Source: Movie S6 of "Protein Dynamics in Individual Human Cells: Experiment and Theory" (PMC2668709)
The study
The authors film clones of the human lung cancer cell line H1299, in each of which one protein is tagged with yellow fluorescent protein (EYFP) at its own chromosomal position and under its natural regulation. They measure the protein in single cells over days and compare it with simple models of transcription and translation.

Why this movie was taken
It is part of the basic description of the clone in which YB1 (Y-box binding protein-1, a regulator of transcription and translation) is tagged. One field, a single panel: yellow fluorescence of tagged YB1 (shown green, brighter with more protein) over the transmitted light image (grey). The cells also carry a red mCherry label used for segmentation, not mentioned for this overlay. The caption mentions no drug. 20x objective, one frame per 20 min. The caption gives 46 h, but the file has 324 frames, which does not match, so the total time is unsure. No clock or scale bar is visible in the two frames seen.

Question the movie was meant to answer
How do the amount and location of tagged YB1 behave over time in individual living cells, including as they divide?

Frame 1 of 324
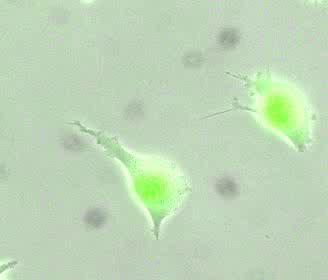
These H1299 lung cancer cells each carry EYFP fused to YB1 at the protein's own chromosomal locus, so the fluorescence follows protein made under natural control. YB1 binds mRNA and packages it into ribonucleoprotein particles, tuning translation and stability, and it can also enter the nucleus and act on transcription. In other work it is largely cytoplasmic in many growing cells, moving into the nucleus under certain stresses or at cell-cycle boundaries (PMC8745666). Its amount in a cell reflects synthesis against degradation and dilution by growth, and each division should share it between the daughters. The movie asks how level and location change through that cycle in undisturbed cells.

Both complete cells are in interphase: they are attached, spread and polarised, and neither is rounded for mitosis. One extends a long process and a short opposite tail; the other holds thin fibres on one side, probably retraction fibres or filopodia. They have ample free substrate around them. Both contain abundant YB1 at similar levels, most of it in the nucleus. The overlay blurs the central peak into the thick cell body, but the companion fluorescence movie of this field shows a sharply bounded, nucleus-shaped signal, about four times the surrounding cytoplasm in the lower cell. Thickness alone would not give such an edge, so these cells already hold a YB1-rich nucleus.

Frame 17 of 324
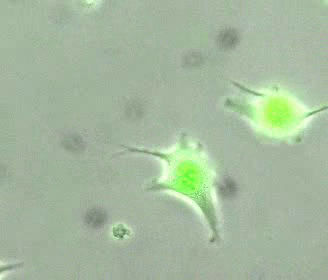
Both cells are crawling and repeatedly changing polarity, with no division, while YB1 stays concentrated in the nucleus. The lower cell moved toward its neighbour while still anchored by its long process. It then pulled most of that process in, leaving a faint fibre, and a broad ruffle spread on that side. The earlier short tail was lost and a new one formed further along the cell's advance. Such turnover probably reflects actin assembly pushing short-lived edges out while myosin contraction and adhesion release draw old processes in.

The neighbour travelled little but also exchanged processes and ruffled; it now has a more compact body, which could be contraction or early rounding.

YB1 keeps its sharp nuclear boundary through these shape changes in both cells, at least four times the surrounding cytoplasm, and in the lower cell the notch of the nucleus is visible in the fluorescence. Nuclear enrichment therefore does not depend on a fixed shape. The haze has dimmed because the transmitted light fell while the fluorescence background stayed level, so it does not report YB1 loss.

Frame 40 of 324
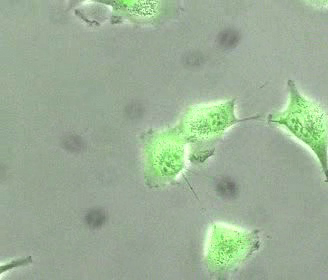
Both cells divided, the neighbour slightly ahead, giving four daughters that share the tagged YB1, and both lost their YB1-rich nucleus on the way. The neighbour first re-extended, so its earlier compactness was probably contraction rather than mitotic rounding. Each mother then drew in its processes and rounded. YB1 stayed in a compact nucleus until late in rounding, then spread through the whole cell between one frame and the next, and three frames later the cell cleaved into two similar-sized daughters. So abrupt a release most simply means nuclear envelope breakdown. The daughters respread quickly, with ruffles mainly facing away from their sisters. The neighbour's daughters stayed joined by a stretched bridge that has since thinned to separate processes, suggesting abscission. The two cells now touching are non-sisters, one from each mother.

The sisters hold similar amounts of YB1, within about 15% for the lower pair, and that pair's total stays close to the mother's through cleavage. The dimmer look of the flat daughters therefore reflects halving and thinning, with no sign of degradation. Their YB1 now fills nucleus and cytoplasm almost evenly, so the new nuclei have not taken the pool back.

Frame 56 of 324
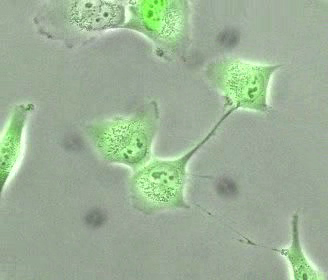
The daughters are settling into interphase: they flatten, pull apart and crawl, and nuclei with distinct nucleoli become visible. The touching non-sisters pivot around each other yet keep their contact. The neighbour's daughters are now linked by one taut strand, where I had inferred abscission. Either the bridge was never cut or their processes met again, so abscission is unproven. The other sisters show only a thin, beaded fibre between them, possibly a remnant of retraction.

YB1 looks dimmer per area in the flattened daughters, and thinning explains much of that. It remains spread fairly evenly over nucleus and cytoplasm, in clear contrast to the nuclear pool their mothers held before division. Rebuilding the nuclear envelope has therefore not been enough to concentrate YB1 again.

A pair of cells entering from the edge differs sharply. One holds bright signal filling its nucleus apart from the nucleoli, with weaker cytoplasm, and this persists as it spreads, much as in the two mothers before they divided. Its partner has almost none. A later cell-cycle stage could explain the YB1-rich nucleus, though stress is possible; silencing could explain the dark cell, but contamination from another clone remains possible.

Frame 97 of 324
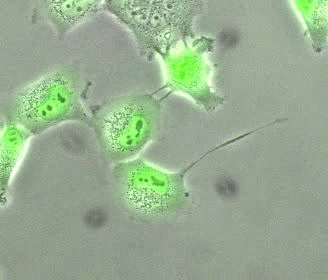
YB1 is returning to the nucleus as the daughters progress through interphase. In the three daughters still in view, signal that was nearly even first showed a nuclear excess about 34–38 frames after their mothers cleaved; it now fills the nucleus at roughly four times the surrounding cytoplasm and spares the nucleoli. The gradual, parallel rise in cells born close together suggests a shared cell-cycle stage. Other work places YB1 entry at the G1/S and G2/M boundaries (PMC8745666), and in A549 lung cancer cells YB1 stays outside the nucleus until late G2 (PMC7072210). Here the rise began well before any of these cells neared division. Stress or nuclear-biased retention of new protein is also possible. This makes the bright-nucleus cell look less like a contaminant and more like one further along. It has begun to round up on retraction fibres, perhaps entering mitosis, but its YB1 is still held in a compact nucleus.

The daughter at the far end of the taut strand crawled back to join the cluster, leaving a long tail that has not detached. In correction, the strand and beaded fibre both reached the same cell, so they cannot both mark sister pairs.

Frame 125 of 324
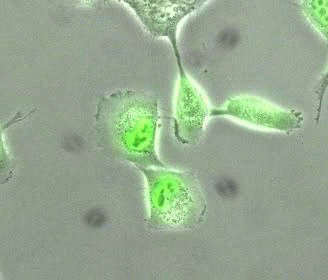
The nuclear-YB1 cell is completing mitosis, which links nuclear enrichment to normal cell-cycle progress and weakens the stress and contaminant explanations. It finished rounding into a sphere while YB1 stayed in a compact nucleus, then the pool spread through the whole cell within one frame, and four frames later it cleaved into two similar-sized daughters. This repeats the founders' sequence and again points to nuclear envelope breakdown. Both daughters inherited comparable YB1 and have respread with no nuclear domain, much like the first daughters after their division, so re-import is slow. A short neck still joins the sisters, so abscission remains unproven, and one stays tethered to the YB1-poor cell.

The two older daughters in the centre remain in interphase and keep their YB1-rich nuclei, so the enrichment is sustained rather than a brief pulse. They swapped places while keeping contact: the long-tailed cell built a ruffling front on its tail side and climbed past its partner as the tail's far end faded, so the old rear became a new leading edge.

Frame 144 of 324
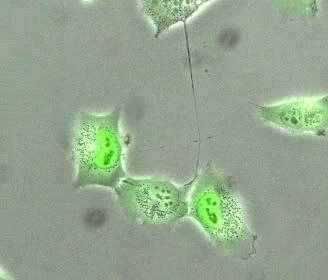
The newest sisters have separated and entered interphase, giving a clearer view of YB1 early in the cycle. One crawled toward the older daughters while the other moved away, drawing their neck into a long process that then parted, so the two are now free. Traction from opposed migration probably helped finish abscission, though the cut itself is not resolved. The tether to the YB1-poor cell stretched into a fine thread but persists.

The inward-moving sister pushed a lamella across the older pair's contact and wedged between them as their connecting process was lost; it now touches both.

Flattening has exposed its nucleoli, and YB1 is nearly even between its nucleus and cytoplasm, so thickness was not hiding a strong nuclear pool. Its older neighbours keep YB1-rich nuclei under the same conditions, favouring cell age or cycle stage over a shared stress. YB1 therefore seems to re-accumulate slowly in the nucleus, perhaps through gradual import, retention or new synthesis, rather than returning when the envelope reforms.

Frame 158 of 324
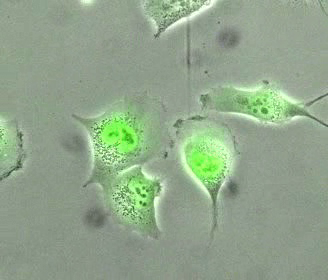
The older daughter farthest from its sister is breaking away from the cluster by reversing its polarity. Its contact with the newer cell narrowed into a neck, stretched to a thread and was lost, while ruffles appeared on the side facing the thin tether. The cell then advanced as a teardrop, with a broad lamella ahead and a tapered tail where its front had been. New actin protrusion and myosin-driven rear contraction probably worked together against the weakening cell-cell adhesion. Its sister also extended a lamella but stayed joined to the newer cell. The tether has faded and blurred at its lower end, so its attachment there is uncertain.

Both older daughters keep YB1-rich nuclei through these changes, so nuclear enrichment does not depend on a stable shape or on contact. The migrating cell's less distinct nucleoli reflect thickening, since its nucleus is still outlined by YB1. The newer cell's nucleus has become brighter than its cytoplasm, and so, more faintly, has that of the elongated cell crawling in, which is its sister turned back from the edge. Their nuclear excess appeared about 45–49 frames after they were born, later than in the older daughters but nearly together in the two sisters.

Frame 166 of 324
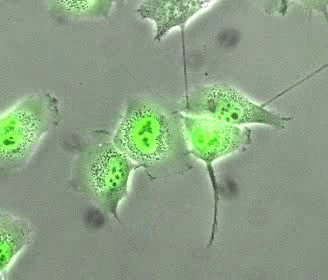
The breakaway older daughter has run into the elongated incoming cell and stalled, so the cluster is reassembling. Its leading ruffles vanished where the two met and the front flattened into a shared edge, while a small new ruffle appeared at one free side. This resembles contact inhibition of locomotion, in which contact locally suppresses actin protrusion. Its tail remains anchored and has drawn out longer. Behind it, its sister spread a broad, thin lamella across the gap and appears to touch it again, so their separation was brief. The newer cell lost its inner-side ruffle and ruffled on the opposite side, turning outward while still touching that sister.

YB1 now stands out more clearly in the nuclei of the newer cell and the elongated one, which supports gradual nuclear accumulation after division. Both remain less enriched than the older daughters. Two cells entering from the edge also have YB1-rich nuclei, so the pattern is common here.

The tether's lower end is sharp again and meets the new contact, so its fading was probably focus rather than detachment.

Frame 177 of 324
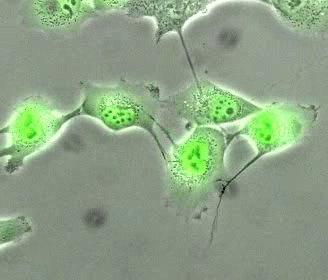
The cluster is stretching into a chain as its cells turn outward, away from their contacts. The older central daughter spread a lamella into free space and crawled that way, while the newer cell swung round, built a front on the opposite side and pulled back. Their broad contact thinned into two taut strands that still hold, so opposed traction has not yet beaten adhesion.

The newer cell then met the cell arriving from the edge. That cell lost its facing ruffles, became more compact and now ruffles on its far side, again resembling contact inhibition of locomotion. The breakaway daughter's stall was brief: it slid along the elongated cell behind a fresh ruffle, opening a gap from its sister that a short process still spans. Its tail was dragged sideways and kinked, with its far end still fixed and thinning.

YB1 stays clearly nuclear and outside the nucleoli in the newer and elongated cells, whose nuclei remain dimmer than those of the older daughters. These rearrangements bring no visible relocation, consistent with slow, cycle-linked accumulation.

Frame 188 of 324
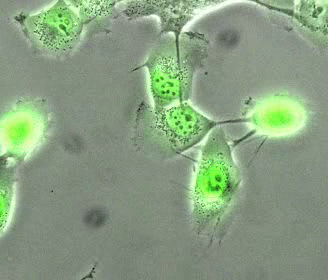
The breakaway older daughter is rounding, probably preparing for its next mitosis, with its abundant YB1 still in the nucleus. It pulled in its lamella and became a smooth oval, leaving its long tail and contacts as thin fibres that hold it in place. Its nucleoli are no longer distinct in the thick body and no furrow is visible, but in the fluorescence alone YB1 still forms a bright, compact core inside a much dimmer rim. Cortical stiffening has therefore come first, and the nuclear envelope has probably not yet broken down. The cell at the opposite edge rounded similarly, also around a compact YB1 core, and may also be preparing to divide. The older sister remains elongated with a YB1-rich nucleus, so she lags in rounding.

The newer cell's link to that edge cell broke as it rounded. The newer cell then reversed, joined the elongated cell and turned along the tether toward the YB1-poor cell. Its new partner spread a lamella the opposite way. Both keep YB1-rich nuclei outside the nucleoli, so nuclear retention persists through this migration.

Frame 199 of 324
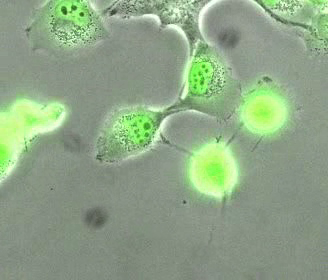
The older sister now overtakes the breakaway daughter: she has entered mitosis and released her nuclear YB1, while the breakaway cell has not. She first narrowed into a spindle with her YB1-rich nucleus intact, then quickly drew in both ends and became nearly spherical, losing visible nucleoli and leaving thin retraction fibres. Her YB1 stayed in a compact nucleus until the last frame before this one and now fills the whole rounded cell. This matches cortical contraction followed by nuclear envelope breakdown. The breakaway sister went from oval to sphere but still holds a bright, compact YB1 core and shows no furrow, so it is rounded yet apparently waiting before nuclear breakdown. The edge cell released its YB1 and has now begun to cleave; its lobes are its separating daughters, though it partly leaves view and overlaps its neighbour.

The newer and elongated cells are crawling apart: one advances into free space while the other spreads a lamella toward the rounded breakaway sister, drawing their broad contact into a narrow neck. Both retain nuclear YB1 outside their nucleoli, so neighbours' rounding and release do not disturb it, supporting cell-by-cell, cycle-linked control.

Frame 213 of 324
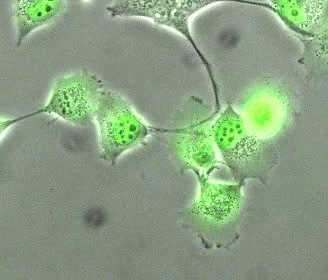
The later-rounding older sister has divided first, confirming that her rounding was mitotic: the sphere elongated about four frames after her YB1 was released, furrowed into two similar-sized cells, then sent ruffles outward from the poles as the daughters flattened and their neck narrowed to thin strands. The breakaway sister rounded earlier but is still spherical with no furrow, and its YB1 remains a bright, compact core. It is therefore probably held before nuclear envelope breakdown, in late G2 or prophase, although a failing, detaching cell remains possible.

The lobed edge cell has also completed division. Its daughters separated along a drawn-out bridge, and one crawled up to the nearest interphase cell, where the facing ruffles of both subsided on contact.

Both divisions repeat the earlier pattern: sisters share YB1 about equally and, once flat enough to show nucleoli, lack a YB1-rich nucleus. The adjacent interphase cells keep theirs, even as the one near the spheres moves off, stretching its contacts with the YB1-poor cell and its interphase partner into thin strands. This supports loss of nuclear enrichment through mitosis and slow recovery, probably by gradual import or retention.

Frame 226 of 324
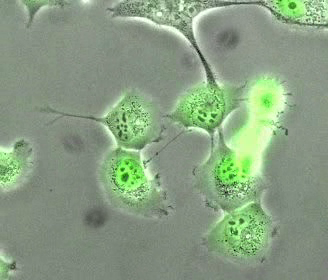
The last spherical older sister has finally divided, so its long wait was a delayed entry into mitosis rather than a failing cell. It had been round for about 35 frames with YB1 still confined to a compact nucleus; then the pool spread through the cell in a single frame, and about six frames later it elongated and cleaved. Other cells took three to five frames from release to cleavage, so nearly all the delay came before nuclear envelope breakdown. A hold in late G2 or prophase would explain this better than prolonged spindle-checkpoint signalling, but neither DNA nor spindle is labelled here. One of the two bright cells is anchored by retraction fibres and the other lies over an interphase neighbour. Both contain abundant YB1.

The other sister's daughters have flattened and drawn apart until their last thin strand disappeared, while the edge cell's daughter now trails a freely ending process where its bridge had been. These three young cells show clear nucleoli but nearly even nuclear and cytoplasmic YB1. Their touching interphase neighbours retain YB1-rich nuclei, one while pushing a ruffling lamella away from its contact. Repetition beside enriched cells strengthens the case for cell-cycle control and slow nuclear recovery after division.

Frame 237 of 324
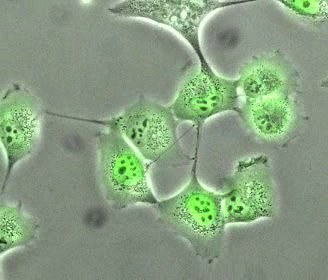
The delayed pair is now leaving mitosis, confirming a successful division and showing where their YB1 goes. The lower daughter withdrew the tongue lying over its interphase neighbour and briefly stayed spherical beside its sister; the upper one flattened first, then the lower. Once nucleoli appeared, neither sister had a YB1-rich nucleus, and their levels were similar. Their sharp dimming mostly reflects lost thickness and glare, rather than degradation. The long rounded wait before nuclear breakdown therefore did not prevent the usual loss of nuclear enrichment.

The slightly older sisters, one in the central contact and one below, now show a nuclear excess, clearer in the central one, as recovery starts about 30–35 frames after their birth. The lower one pivoted around its YB1-rich neighbour and pushed a ruffling front into the space vacated by the dividing pair. That neighbour moved away from the centre, stretching its links into a single strand, and met the other enriched cell, where facing ruffles subsided, again suggesting contact inhibition. Both enriched nuclei persisted throughout.

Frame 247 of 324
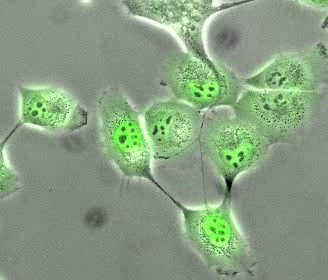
Nuclear YB1 is recovering in the sisters from the prompt division. The faint excess noted earlier has grown in both the central and lower sister, filling the nucleus around the nucleoli, while the delayed pair, which divided later, remains nearly even after flattening. This order fits slow re-accumulation after mitosis, by import, nuclear retention or new synthesis. Age is not the whole story: the edge cell's daughter, born around the same time as the recovering sisters or before, still lacks a clear nuclear excess, so cells probably vary in cycle timing or import.

The lower sister crawled behind its ruffling front toward the delayed pair, drawing its broad contact with the YB1-rich neighbour into a short, dense stalk. That neighbour ruffled outward, and its links to the other enriched cell and the centre thinned to strands without breaking. The edge cell's daughter pulled in its free trailing process, and the enriched cell beside it pushed a lamella into the vacated space. Both enriched nuclei persisted through this.

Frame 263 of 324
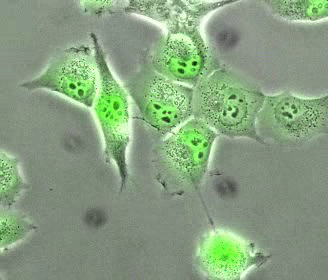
The lower YB1-rich cell is rounding, probably on its way to mitosis, again from a strongly enriched state. Its stalk to the recovering lower sister stretched and disappeared, leaving a fine thread, then it drew itself in and rounded with one side process, its nucleoli no longer distinct. No furrow is visible, and YB1 is still held in a compact core, so nuclear envelope breakdown has probably not yet happened. The other enriched cell, its sister, lost its strand to it and narrowed into a spindle, keeping YB1 in its nucleus; this could be migration or an early step toward division.

Nuclear YB1 keeps recovering by age. It is clear in both prompt-division sisters, and the edge cell's daughter, which had lagged, now shows a modest excess, so its recovery was delayed rather than absent. The delayed pair remains nearly even despite flattening and moving in contact with enriched neighbours, again favouring cell-by-cell timing.

A cell from the opposite side snapped its long tether while advancing, then met the spindle cell. Its facing ruffle vanished and ruffling moved to a free edge, probably contact inhibition of locomotion.

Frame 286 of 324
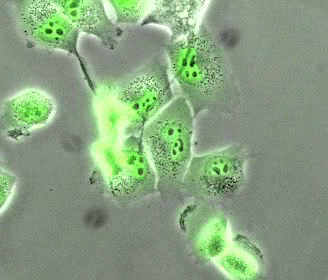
Both strongly YB1-enriched sisters have divided within a few frames of each other, confirming that the first one's rounding was mitotic and that the other's spindle shape led into division. The lower cell drew in its processes and became spherical, its YB1 spread from a compact nucleus through the whole cell in one frame, and about five frames later it cleaved. Its daughters already push ruffles outward. The spindle cell kept a YB1-rich nucleus with nucleoli while narrowing and held the pool there as it rounded; YB1 then dispersed equally abruptly, and three frames later the cell furrowed against the recovering lower sister. Its glare reflects thickness and does not show new synthesis. Release at nuclear envelope breakdown, after rounding has begun, is now a repeated pattern.

The delayed pair now shows a nuclear excess around its nucleoli, clearer in one sister and modest in the other. It began roughly 45–54 frames after their birth, close to the 45–49 frames of the two sisters that have just divided, so the long rounding need not have slowed it. The earlier-born prompt sisters remain clearly enriched.

The cell touching the dividing spindle crawled away, drawing their contact into a taut strand that persists through cleavage, so mitotic rounding did not abolish this attachment. An incoming cell lost its trailing link and became compact, but its nucleoli remain visible, so contraction or early rounding are both possible.

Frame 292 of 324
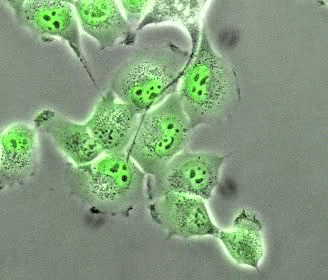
Both new sister pairs are returning to interphase, and their YB1 is again without nuclear enrichment. In the spindle cell's pair, the lower daughter flattened first and pushed a ruffling process outward, while the upper stayed thick longer before spreading. Once flat, both have similar, nearly even YB1, right beside an older cell whose nucleus remains strongly enriched. Their fading glare mainly reflects lost thickness rather than degradation. The other pair also looks nearly even; its sisters drew apart, one against an interphase neighbour and the other ruffling outward, leaving a narrow bridge, so abscission is unproven. These repeats support cell-by-cell, cycle-linked loss and slow recovery, probably by gradual import or retention.

The incoming cell ruffled, elongated and flattened with a YB1-rich nucleus, so its compactness was contraction rather than mitotic entry. The strand held through division thinned to a beaded thread ending at the upper daughter, which probably inherited the attachment. A long process from the YB1-poor cell now stretches across the cluster, apparently reaching the lower enriched cell.

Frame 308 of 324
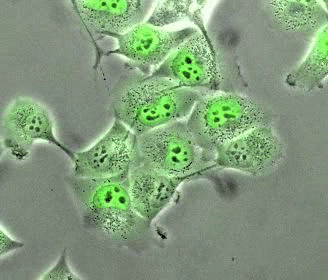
All four newest daughters have completed their return to interphase, and their YB1 remains low and nearly even between nucleus and cytoplasm. Flattening of the outermost sister has now exposed its nucleoli, so thickness was not hiding a strong nuclear pool. Touching neighbours keep enriched nuclei, one of them at an intermediate level, consistent with graded accumulation after division. The daughters remain un-enriched throughout, so re-import is not immediate after nuclear reassembly.

The outermost sister swung toward the right-hand enriched cell, drawing its bridge into a long, thin process while its outward ruffling front advanced. Contact with that cell and the central neighbour then closed most of the gap between them. The process persists, so abscission is still unproven. In the other pair, one sister crawled outward behind a lamella, leaving a tapered tail attached beside its sister.

The strand that had survived mitosis finally let go and recoiled, and the YB1-poor cell's long process shortened from the lower enriched cell, probably as traction and contraction overcame adhesion.

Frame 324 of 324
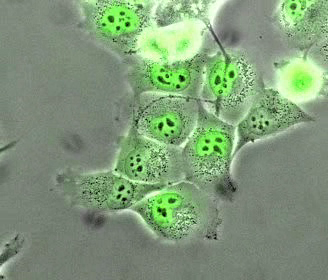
One more strongly YB1-enriched cell has divided and another is rounding, as the youngest cells begin to recover. The upper cell, beside the YB1-poor one, kept its nuclear YB1 until it rounded quickly; the pool then dispersed within a frame, and about five frames later the cell became two-lobed and is cleaving. The cell entering from the right drew in its front and is now a sphere without visible nucleoli, but its YB1 is still a bright, compact core and there is no furrow, so it has probably not yet broken down its nucleus. Their glare mainly reflects thickness.

Among the newest daughters still in view, one of the spindle cell's pair now shows a faint nuclear excess; the remaining bridge partner and the outermost sister are still nearly even. The intermediate neighbour is more clearly enriched. This again fits gradual import, retention or synthesis.

The outermost sister crawled away and its long bridge parted, completing that separation; the other pair's link also disappeared as one sister left view. The remaining bridge partner then pushed a lamella past the lower enriched cell into free space.

Overall, YB1 is released and shared at each division and slowly rebuilt in each nucleus, despite frequent contact changes.

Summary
H1299 cells hold most of their YB1 in the nucleus late in interphase, release it abruptly as they enter mitosis, share it between daughters, and rebuild the nuclear pool slowly. The founders began nuclear-enriched. In eight dividing cells YB1 stayed compact into rounding, then spread through the cell within one frame, most simply by nuclear envelope breakdown; cleavage followed about 3–7 frames later. Daughters began nearly even, and a nuclear excess outside the nucleoli appeared roughly 30–55 frames after birth, by import, retention or new synthesis.

The founders divided at about frames 28 and 32, an edge cell by 109, and two sisters born at 28 divided at 203 and 223. The sisters born at 109 divided at about 280 and 283. Another cell was cleaving by 324. Between divisions, cells crawled and exchanged contacts without losing nuclear YB1.

These four complete cycles took 170–195 frames: over 56 h at 20 min per frame, but 24–28 h if the file spans 46 h. H1299 clones elsewhere average 21 ± 4 h (PMC3492413), so 20 min per frame is unlikely. A companion movie of another clone has the same caption but 275 frames, so the true interval is unknown.

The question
Location is answered well. Young cells have nearly even YB1 (frames 56, 144, 237, 308); older ones have nuclei at least four times brighter than the surrounding cytoplasm (1, 17, 97, 144). Enriched and even cells touch in frames 247 and 324, arguing against a shared stress or imaging change.

Amount is partly answered. Sisters receive similar amounts (within about 15% in the lower founder's pair), and total signal is roughly kept through cleavage. From shortly after birth to mitosis, followed cells gain roughly two- to threefold. Saturated nuclei and neighbours' glow limit precision, and synthesis and degradation are not separated. Cycle stage is inferred from age and division.

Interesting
First, nuclear recovery starts about one-sixth to one-third into the cycle, probably in G1. In A549 cells YB1 was reported to stay cytoplasmic or perinuclear until late G2 (PMC7072210). Imaging this clone with a FUCCI reporter and photobleaching one compartment would test whether early import or retention differs.

Second, one cell stayed round for about 35 frames with a compact YB1 nucleus before releasing it and dividing. A hold in late G2 or prophase is plausible, not shown. A DNA label and a nuclear envelope marker would test it.

Third, the nuclear signal might be a processed, tagged fragment. In one study, full-length YB1-GFP was cytoplasmic and a C-terminal fragment nuclear (PMC3766096), but another found no specific cleavage (PMC7072210). This is speculative. Fractionated, synchronised cells could be blotted for YB1 and EYFP.

Fourth, the large, granular YB1-poor cell stayed at the edge from about frame 70 to the end, longer than a full cycle, with no observed division. It could be senescent or polyploid, have silenced the tag, or come from another clone. Much of it lies outside view. DNA content, senescence staining and genotyping would distinguish these.

